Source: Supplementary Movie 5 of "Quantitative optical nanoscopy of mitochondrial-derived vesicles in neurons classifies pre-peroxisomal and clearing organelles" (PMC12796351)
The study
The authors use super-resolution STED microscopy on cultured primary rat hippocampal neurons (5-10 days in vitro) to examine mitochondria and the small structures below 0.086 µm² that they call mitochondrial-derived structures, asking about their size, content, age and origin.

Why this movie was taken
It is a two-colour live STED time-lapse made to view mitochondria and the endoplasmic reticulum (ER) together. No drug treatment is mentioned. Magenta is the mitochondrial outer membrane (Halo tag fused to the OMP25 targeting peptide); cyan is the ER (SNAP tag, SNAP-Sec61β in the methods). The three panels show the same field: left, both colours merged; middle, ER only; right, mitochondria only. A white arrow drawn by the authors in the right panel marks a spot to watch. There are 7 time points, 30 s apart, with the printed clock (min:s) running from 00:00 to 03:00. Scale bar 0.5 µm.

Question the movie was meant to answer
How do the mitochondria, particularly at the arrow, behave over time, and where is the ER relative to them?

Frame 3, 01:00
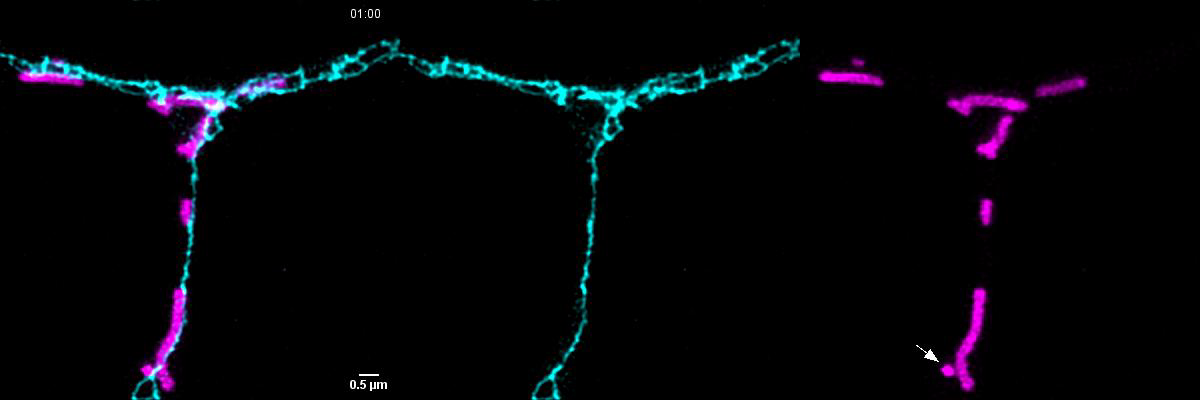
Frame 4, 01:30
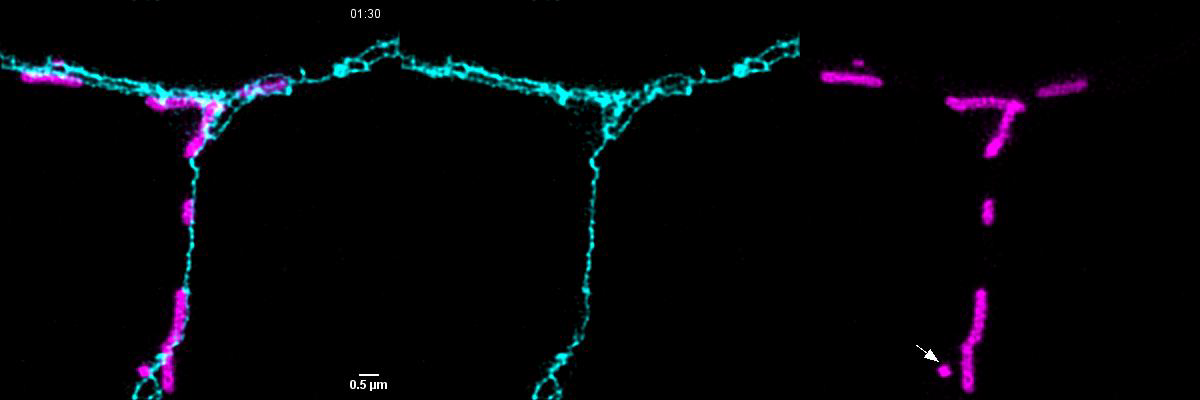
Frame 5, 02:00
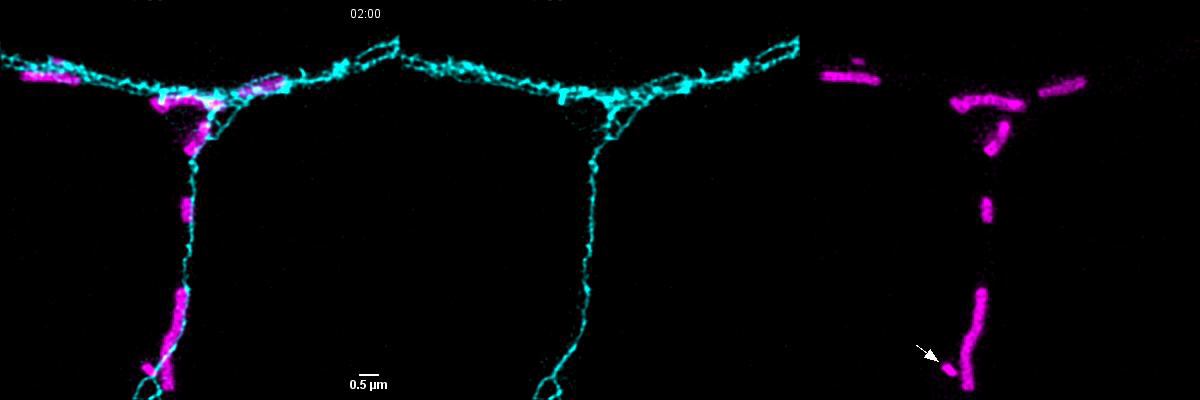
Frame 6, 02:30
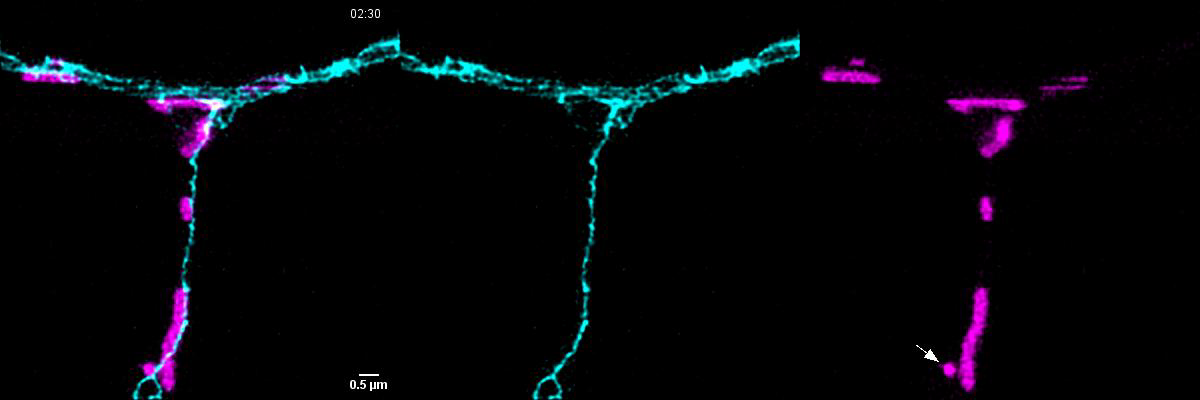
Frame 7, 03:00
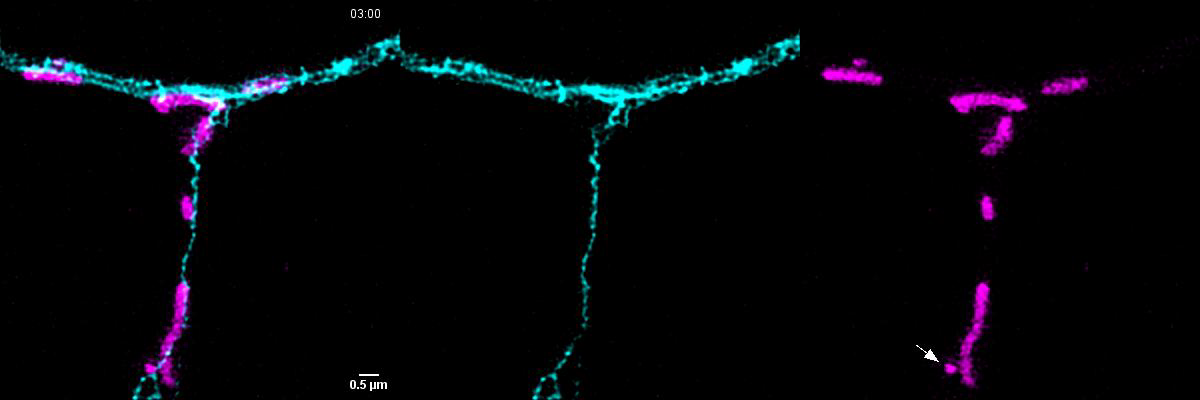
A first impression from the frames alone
The lateral outer-membrane body parts from the rod after the rod bends toward it, then stays close as if on a short leash. Seen: at 01:00 the rod is bent toward the body and OMP25 is continuous between them. At 01:30 the rod straightens, a dark gap opens, and the body shifts the opposite way. At 02:00 the body is elongated along the axis pointing at the rod. It then rounds up and stays about 0.1 µm away with dim OMP25 between. It neither leaves nor visibly re-fuses. Inference: a bend followed by recoil is what a strained neck would give when it lets go or thins below detection. The 01:30 opening may therefore be a stretch of a persistent nanotether rather than the release itself. The background does not explain why a released vesicle stays for 90 s. The body was already present at 00:00, so a visitor or an older fission product remains possible.

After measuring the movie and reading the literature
Mitochondrial bud parts once, then comes back
In one event, a small outer-membrane body beside a neuronal mitochondrion is clearly separate in only one of seven frames and then lies almost touching it again; the movie cannot show whether the two were ever joined, whether the body was cut free, or what keeps it close.

The tests that would decide between a cut neck, a hidden tether and mere contact are missing: no photoactivation, no raw counts, 30 s sampling, and my simulation of deconvolution crashed. What follows concerns one event.

The arrowed body is clearly apart from the mitochondrion in 1 of 7 frames. The weakest outer-membrane signal between them is 0.62-0.74 of the rod in the first three frames, 0.05 at 01:30, and 0.41-0.47 in the last three. The gap is about 270 nm and drift is too small to cause it. So the opening, the opposite displacement and the elongation at 02:00 are real, and the body then lies near the rod again.

The proposed cause is not established. The rod is bent toward the body at 00:00 as well as at 01:00. It straightens twice: at 00:30 the body follows it, at 01:30 the body goes the other way. One parting in two straightenings is no evidence of recoil, though a body that first follows and then does not would also suit a bond lost in between.

Continuity is also unproven. Sliding the separate frame-4 body and rod together without a bridge predicts gap signals broadly like those observed; the signal is below prediction in frames 2, 5 and 7 but above it in 1, 3 and 6. The excess in frames 3 and 6 leaves a neck possible. A 20 nm tube with normal OMP25 density should give about 33-59 display units against 12 seen at 01:30, but deconvolution may hide a dim link.

The body stays 145-225 nm from an ER junction in 7 of 7 frames while its distance to the rod spans 283-580 nm. That suggests an ER leash, but does not test one. Body and junction positions correlate weakly (r = 0.37), the body shifts 230 nm while the junction shifts 25 nm, the junction match is coarse, and a thin branch would keep them close anyway.

Lingering is not peculiar to this event: Movie 2 shows it by measurement, Movies 1 and 4 only by eye, and the Movie 4 measurement did not confirm it.

Fig. 9a shows this event at 30, 60 and 90 s as detachment, stopping on the one open frame; I found no mention of the return. Nearest opened work reports pulled OMP25 tubules that disconnect or retract, with ER at division sites and later fusion. What remains is a caution about calling this single event a completed release.

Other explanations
Probabilities overlap where stated.
1. Scission between 01:00 and 01:30, then lingering (authors' 'detachment'; a sub-case of the best explanation). For: body follows the rod at 00:30, opposes it at 01:30; clean gap; frame-3 signal above the unbridged prediction. Against: body already present at 00:00, continuity never shown. About 0.3.
2. Already separate at 00:00, a neighbour or older fragment that touches and parts (also a sub-case). For: frames 1 and 2 fit unbridged objects. Against: it moves with the rod at 00:30. About 0.2.
3. Persistent OMP25 nanotether. For: return, elongation toward the rod at 02:00, excess signal in frames 3 and 6. Against: path minimum 12/255 at 01:30; a 20 nm tube at the rod's OMP25 density should give about 33-59 and a 10 nm tube 17-30 (analytic). Not excluded: deconvolution may suppress a dim link and my test of that failed. About 0.25.
4. Transient parting then re-fusion. For: bridge returns to 0.41-0.47. Against: mostly what blur gives; no content exchange measured. About 0.15.
5. Strained neck with elastic recoil as the cause of the parting (could accompany 1 or 3). For: opposite displacement at 01:30. Against: the bend at 00:00 relaxed without parting; 30 s sampling. About 0.1.
6. Gap from focus or imaging: about 0.05; both objects are bright and sharp in frame 4.

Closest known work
Nearest, opened in passages: PMC10998583. Same: OMP25-labelled tubules under tensile force disconnect or retract; ER at 82.4% of force-induced divisions; many disconnected fragments later fuse (58.6% of mtDNA-null ones). Different: tip tubules in COS-7, not a lateral body in a neuron; no lingering beside an ER junction in the passages read. Source PMC12796351 (opened, passages and Fig. 9): the same event, presented as release. PMC4713473 (opened, passages): OMM vesicle pinched off from a protrusion tip in Arabidopsis; no return described there. PMC5472732 (opening seen in search only): repetitive constriction of the inner compartment in neurons. What is left as new: only that in this one published event the body returns to the rod in the frames after the figure stops.

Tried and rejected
Drift as cause of the gap (ER field shift under 2 px): rejected. Signal at 01:00 as proof of a neck: not accepted, since unbridged objects predict 116 of the observed 140. Position correlations across seven frames, body-rod 0.31 and body-junction 0.37: uninformative, and no support for an ER leash. Movie 4 automatic bridge measure: unstable picks, not used as support. Control body at upper left: not found in the chosen window, so no internal control. Simulation of tether visibility after deconvolution: crashed, no result.

